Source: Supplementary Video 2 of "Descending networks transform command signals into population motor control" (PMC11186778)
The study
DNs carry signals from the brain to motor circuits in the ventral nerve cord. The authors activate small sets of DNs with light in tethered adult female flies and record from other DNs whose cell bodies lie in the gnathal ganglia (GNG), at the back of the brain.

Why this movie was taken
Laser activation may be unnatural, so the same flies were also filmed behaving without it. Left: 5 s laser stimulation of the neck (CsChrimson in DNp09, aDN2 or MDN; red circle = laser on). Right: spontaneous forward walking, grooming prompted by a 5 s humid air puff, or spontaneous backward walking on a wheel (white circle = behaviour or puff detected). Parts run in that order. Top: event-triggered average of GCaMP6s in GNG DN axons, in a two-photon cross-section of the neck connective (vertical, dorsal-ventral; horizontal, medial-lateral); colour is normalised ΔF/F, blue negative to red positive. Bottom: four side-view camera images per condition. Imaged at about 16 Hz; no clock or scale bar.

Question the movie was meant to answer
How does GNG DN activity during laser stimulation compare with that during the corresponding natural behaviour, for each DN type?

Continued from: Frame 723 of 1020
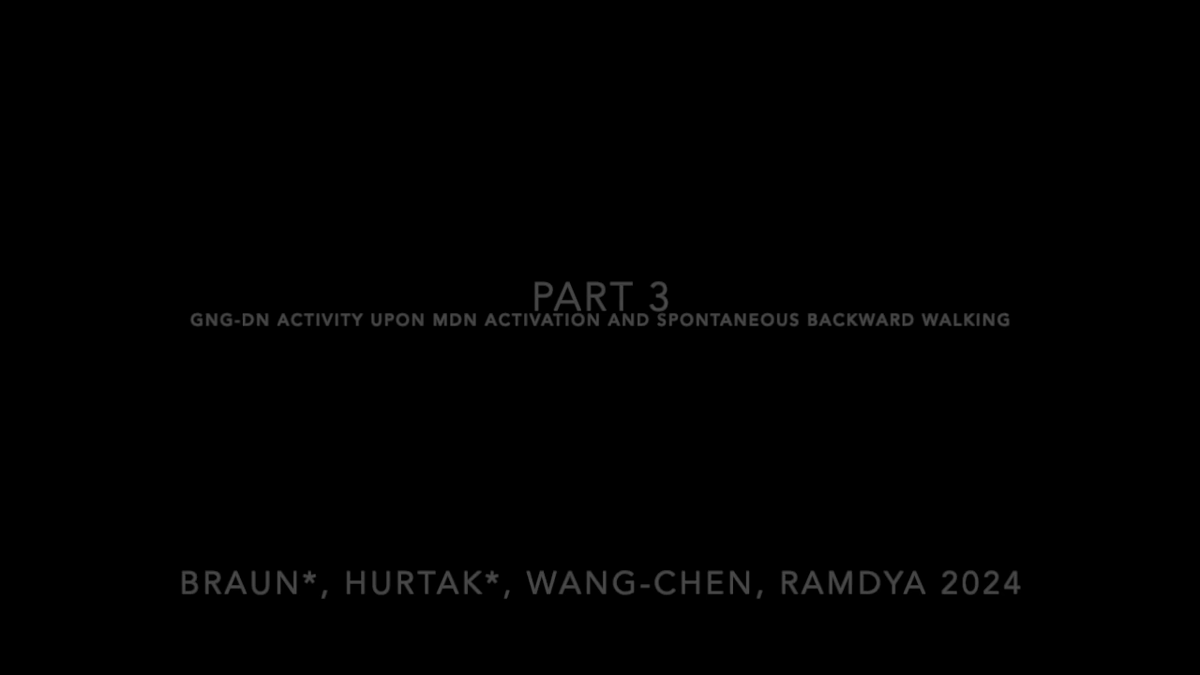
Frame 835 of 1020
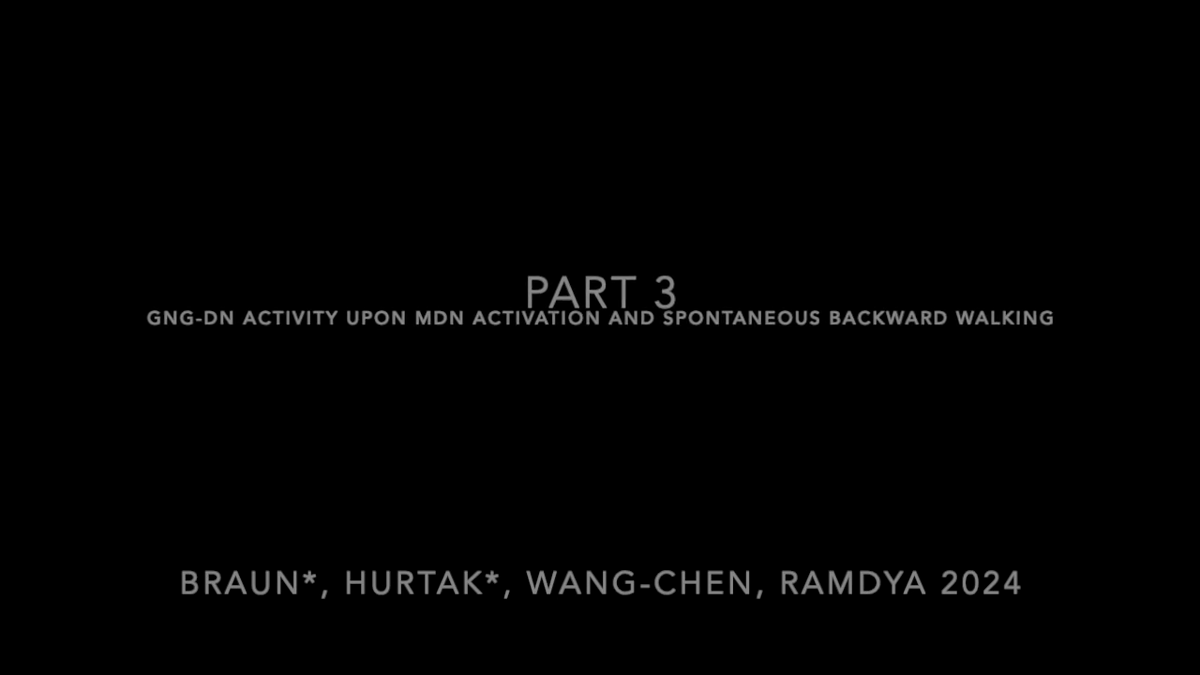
No fly or neural activity is visible over this interval, because the MDN title stays up until it begins to fade. How the GNG DNs recover from aDN2 drive remains unknown.

The site of stimulation matters for all three comparisons. The laser is aimed at the neck, so spikes evoked in DN axons there can travel down to the nerve cord and probably also backward into the brain, where the DN's collaterals could excite GNG DNs. A response could instead return from the nerve cord through ascending neurons once the legs move. For MDN, GNG DN calcium that rises with the laser before backward stepping would favour the brain route, while calcium that follows the legs would favour feedback, within the limits of a slow, averaged signal. MDN cell bodies are known to lie in the brain outside the GNG, so MDN axons themselves should add little to the map.

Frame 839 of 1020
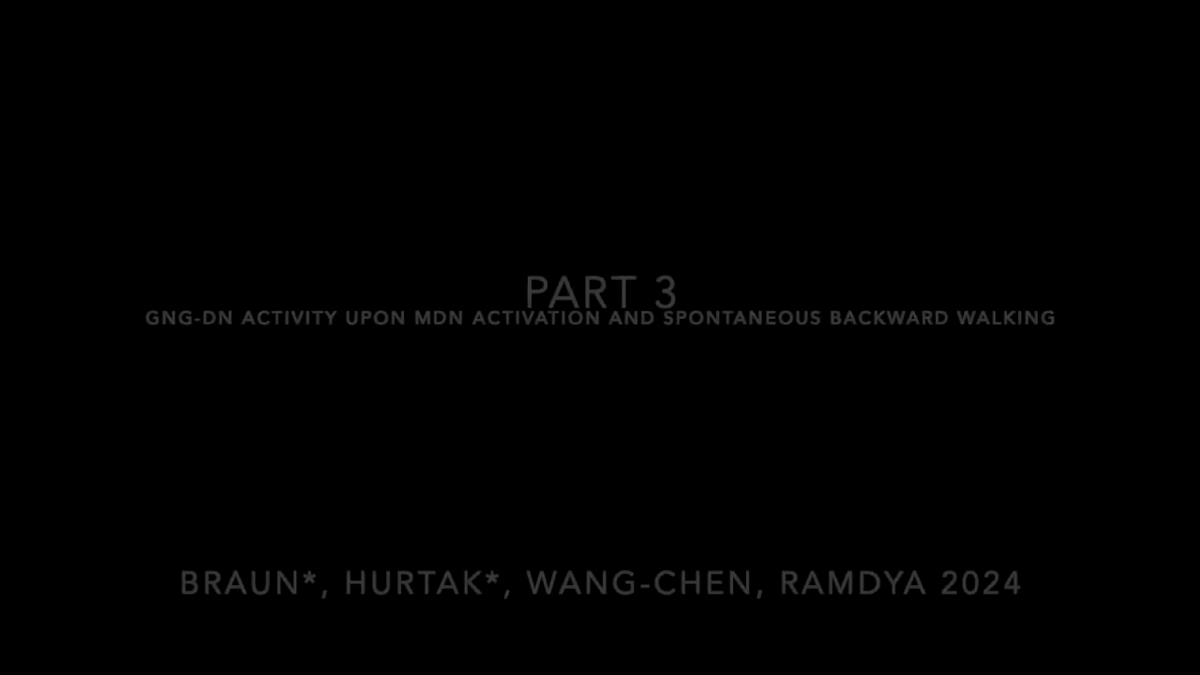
No fly or neural activity is visible here: the MDN title is only fading out, so the state of the GNG DNs is unknown and the earlier readings stand.

My last note made timing sound too decisive. GNG DN calcium that follows the legs could also come from slow recruitment within the brain, and ascending feedback could return faster than GCaMP6s can resolve. The spontaneous condition adds a second test. Backward walking on the wheel should produce leg feedback without the laser, so signals shared by both maps would fit feedback or a common backward-walking network, while signals found only with the laser would point to MDN drive itself or to unusually vigorous stepping. The two onsets also differ in meaning: the laser marks when the drive begins, but the walking marker appears only once backward movement is detected, so DNs involved in starting it could already be active before the marker.

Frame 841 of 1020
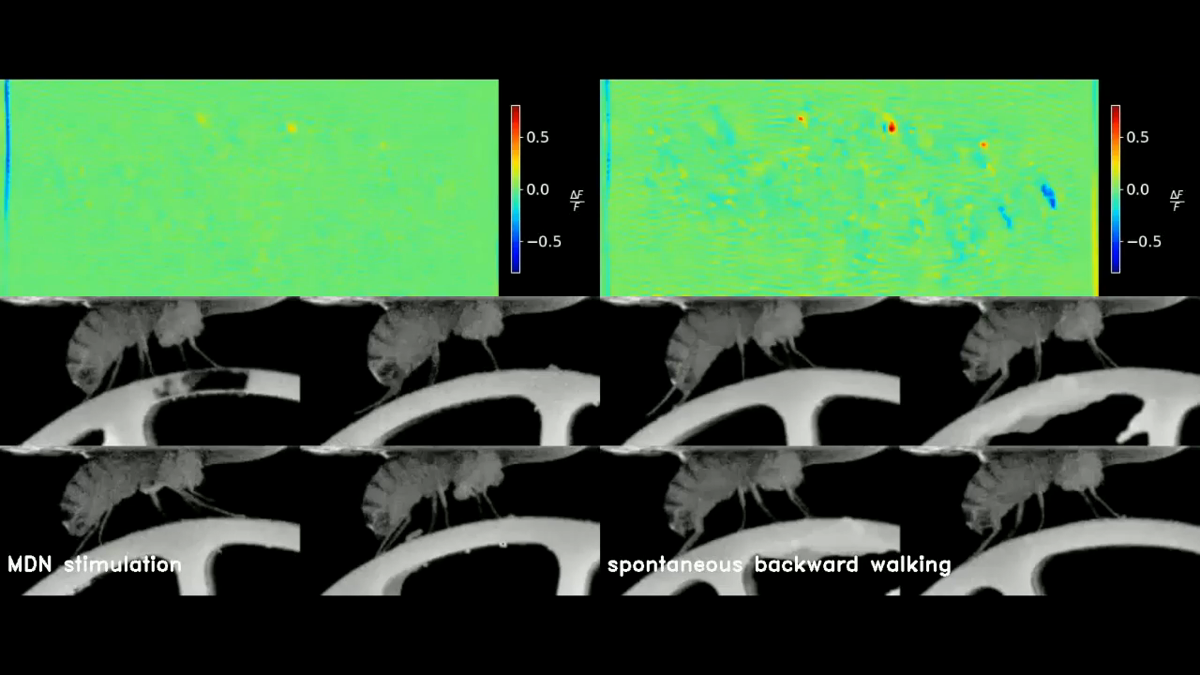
The GNG DNs are near baseline before either backward-walking trigger, with no marker on and most of both GCaMP6s maps close to zero. A few dorsal points stand out even so. Three small spots are well above zero before spontaneous walking, and fainter ones sit at matching places before MDN drive. They could be axons whose activity fluctuates without the laser, or bright structures that move slightly with the neck; recurrence in the same places fits either explanation if both maps come from one fly. Their larger signal on the spontaneous side could mean they rise ahead of backward walking, but a few active trials or more tissue movement in a small average could look the same. Two decreases on one side could be axons falling quiet or slight tissue movement.

All eight views show the fly on a wheel, including the MDN trials, so the ball-versus-wheel difference I raised does not apply. The ΔF/F scales also match, so response sizes can be compared directly. Most legs rest on or near the wheel, but stepping cannot be judged yet.

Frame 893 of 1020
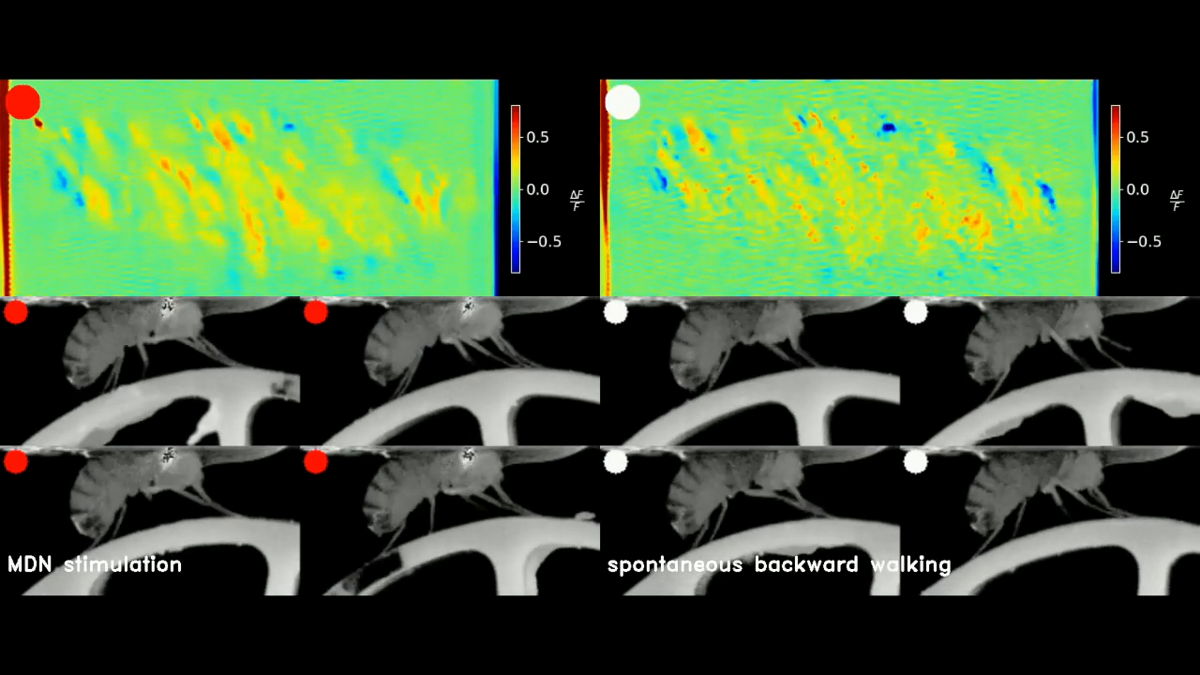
MDN drive makes the fly step backward and engages GNG DNs much as self-started backward walking does. Soon after laser onset the wheel surface turns toward the head, as legs pushing forward would make it, and the forelegs reach out along it. GCaMP6s then climbs gradually to similar levels in both maps, in overlapping dorsal and medial axons; a ventral lateral cluster is somewhat stronger spontaneously. Unlike with DNp09, MDN stimulation shows no large extra recruitment, which fits a shared backward-walking network or leg feedback. MDNs themselves are active during spontaneous backward walking in other work (PMC6197219), so the two conditions may share this drive.

The MDN map stays flat until the laser, but weak signals in the later pattern begin just before the spontaneous walking marker. In one filmed trial the wheel was first turning toward the tail, as in forward walking, and reversed shortly before the marker, so movement before detection probably contributes, as could neck motion.

The dorsal spots vanish well before walking, and the brightest one's site turns negative as the edge bands reverse, pointing to neck displacement. That displacement may also explain the matched lateral decreases, though inhibition remains possible.

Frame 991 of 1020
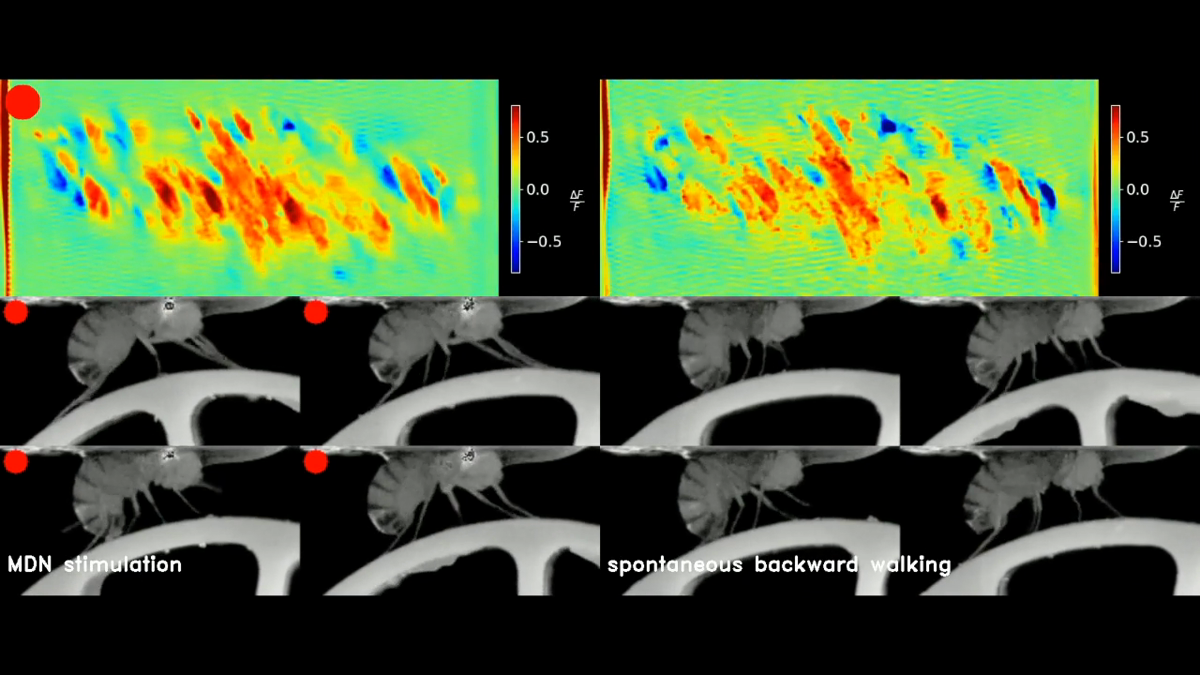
MDN drive keeps the fly stepping backward while GNG DN calcium climbs. In three filmed trials the legs cycle and the wheel keeps turning toward the head; in the fourth the wheel nearly stops partway through. GCaMP6s rises steeply for the first 2 s, then creeps upward in medial axons, without the decline seen under DNp09 or aDN2.

Spontaneous trials behave differently. Their marker has the same 1 s length in each, so it does not give the end of the bout, but all the wheels slow soon afterward: two turn briefly back toward the tail and then stay nearly still, while the other two creep on backward for a time. Yet the medial response keeps strengthening, almost in parallel with the MDN side, while the early ventral lateral cluster eases slightly. Vigorous backward stepping therefore does not seem necessary for the late signal. GCaMP6s decays over about 1 s (PMC6197219) and could outlast a bout, but a continuing rise suggests further drive, perhaps from slow stepping, posture or grooming: some trials show a hindleg held behind or forelegs ahead. The later match between maps is thus not a clean backward-walking comparison.

The lateral decreases persist although the edge bands weaken or reverse, so a simple sideways shift of the whole neck is unlikely to explain them; local neck deformation or inhibition remain possible.

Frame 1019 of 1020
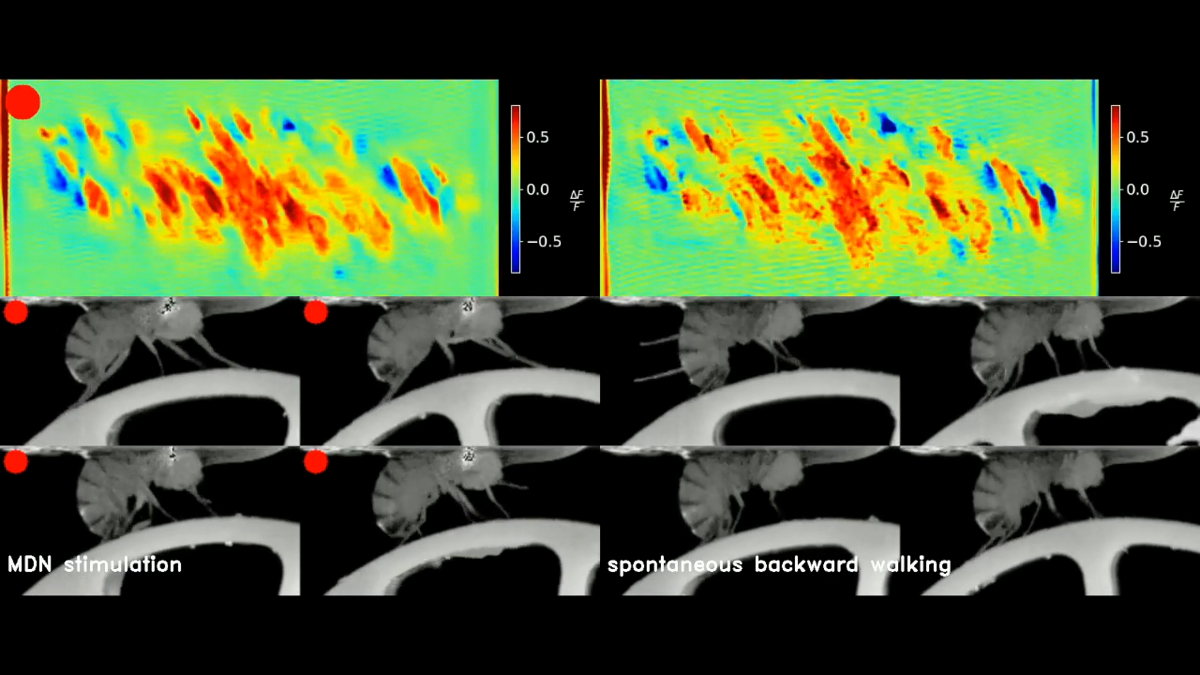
MDN drive keeps the legs moving to the end, and GNG DN calcium is still creeping upward in medial axons while the laser is on. Backward movement is uneven: two wheels turn toward the head, a third slows and then turns again, and in the fourth the legs move over a nearly still wheel. Several trials show a hindleg reaching behind the abdomen, consistent with work showing that MDN acts strongly on hindleg circuits; in backward walking the swing phase carries the leg backward (PMC7710706), so such reaches can be steps rather than posture or grooming.

The spontaneous side is no longer standing quietly. In one trial the wheel now turns toward the tail, as in forward walking, while in another a new backward bout starts and then stops. In the other two the wheel is almost still, and one of these lifts its hindlegs clear of it, perhaps in grooming. The spontaneous medial signal rises faster than on the MDN side in this interval, alongside the renewed stepping.

GNG DNs therefore look similarly active in unlike behaviours, including what looks like forward stepping, perhaps through shared arousal, leg feedback or lingering calcium. The clip ends with the laser on, so recovery is never shown and MDN's own contribution cannot be separated from feedback.

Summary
Descending neurons (DNs) link the fly's brain to leg and body circuits in the nerve cord. GCaMP6s in their neck axons shows which GNG DNs become active when one DN type is driven. From a near-flat baseline (frame 241), DNp09 drive recruited many medial dorsal and ventral axons by frame 339. The response peaked about 3 s into the laser and fell by nearly half by 419, mostly laterally, while the fly ran and paused in bouts. Spontaneous forward walking, which continued well past its 1 s marker, brought only weak, mixed changes.

aDN2 drive stopped the fly walking within about 0.6 s; the forelegs then worked at the head over a patchy map (639). By 719 the fly was nearly motionless and the map mostly negative. The puff evoked repeated foreleg raising and strong, lasting medial and dorsal signals.

MDN drive made the fly step backward (893). Calcium climbed steeply, then crept up to 1019, closely resembling the spontaneous map.

GNG DNs were probably excited through brain connections, with leg or sensory feedback contributing; the movie cannot separate these. Every part ended with the laser on, so recovery is never shown.

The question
The movie answers this partly; the relation differs by DN type. DNp09 stimulation recruits GNG DNs far more strongly and widely than spontaneous forward walking (339, 419), and walking itself does not explain the gap: calcium stayed high when stimulated trials paused and near baseline while most spontaneous trials walked. aDN2 stimulation gives a weaker, mixed response than puff-elicited grooming, with partly overlapping hotspots (639, 719); the puff map's narrower scale exaggerates this gap somewhat. MDN stimulation and spontaneous backward walking give similar strength and pattern on matched scales (893, 1019).

Behaviour limits the comparison: walking was part of the baseline before aDN2 and the puff, a puff adds sensory input, the spontaneous backward trials later mix pauses with steps in both directions, and neck displacement may create some decreases. Averages without trial counts or variability also leave small differences uncertain.

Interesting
Medial calcium keeps strengthening after spontaneous backward walking mostly slows (991), and rises again as one trial appears to step forward (1019). It could reflect arousal, leg feedback or a lasting motor state, beyond slow GCaMP6s decay. I am fairly confident of the rise but not its cause. Aligning trials to walking offset and to each later step bout, with a faster indicator and motion correction, would test this.

Under aDN2 drive the map turns mostly negative with the laser on (719). Walking-related DNs may fall quiet because aDN2 arrested a walking fly; adapting drive, inhibition or a focus shift could contribute. In the study's stimulation-only movie, similar decreases fade once the laser ends and walking resumes. Confidence is moderate. Stimulating aDN2 in flies already standing still, with a calcium-independent reference fluorophore, would test it.

Lateral decreases recur at similar positions with MDN stimulation and spontaneous backward walking (893, 1019). They could mark DNs suppressed during backward walking, but neck deformation is equally plausible, so confidence is low. A reference fluorophore would expose displacement; electrophysiology of identified DNs, with or without leg movement, would test inhibition and its dependence on feedback.

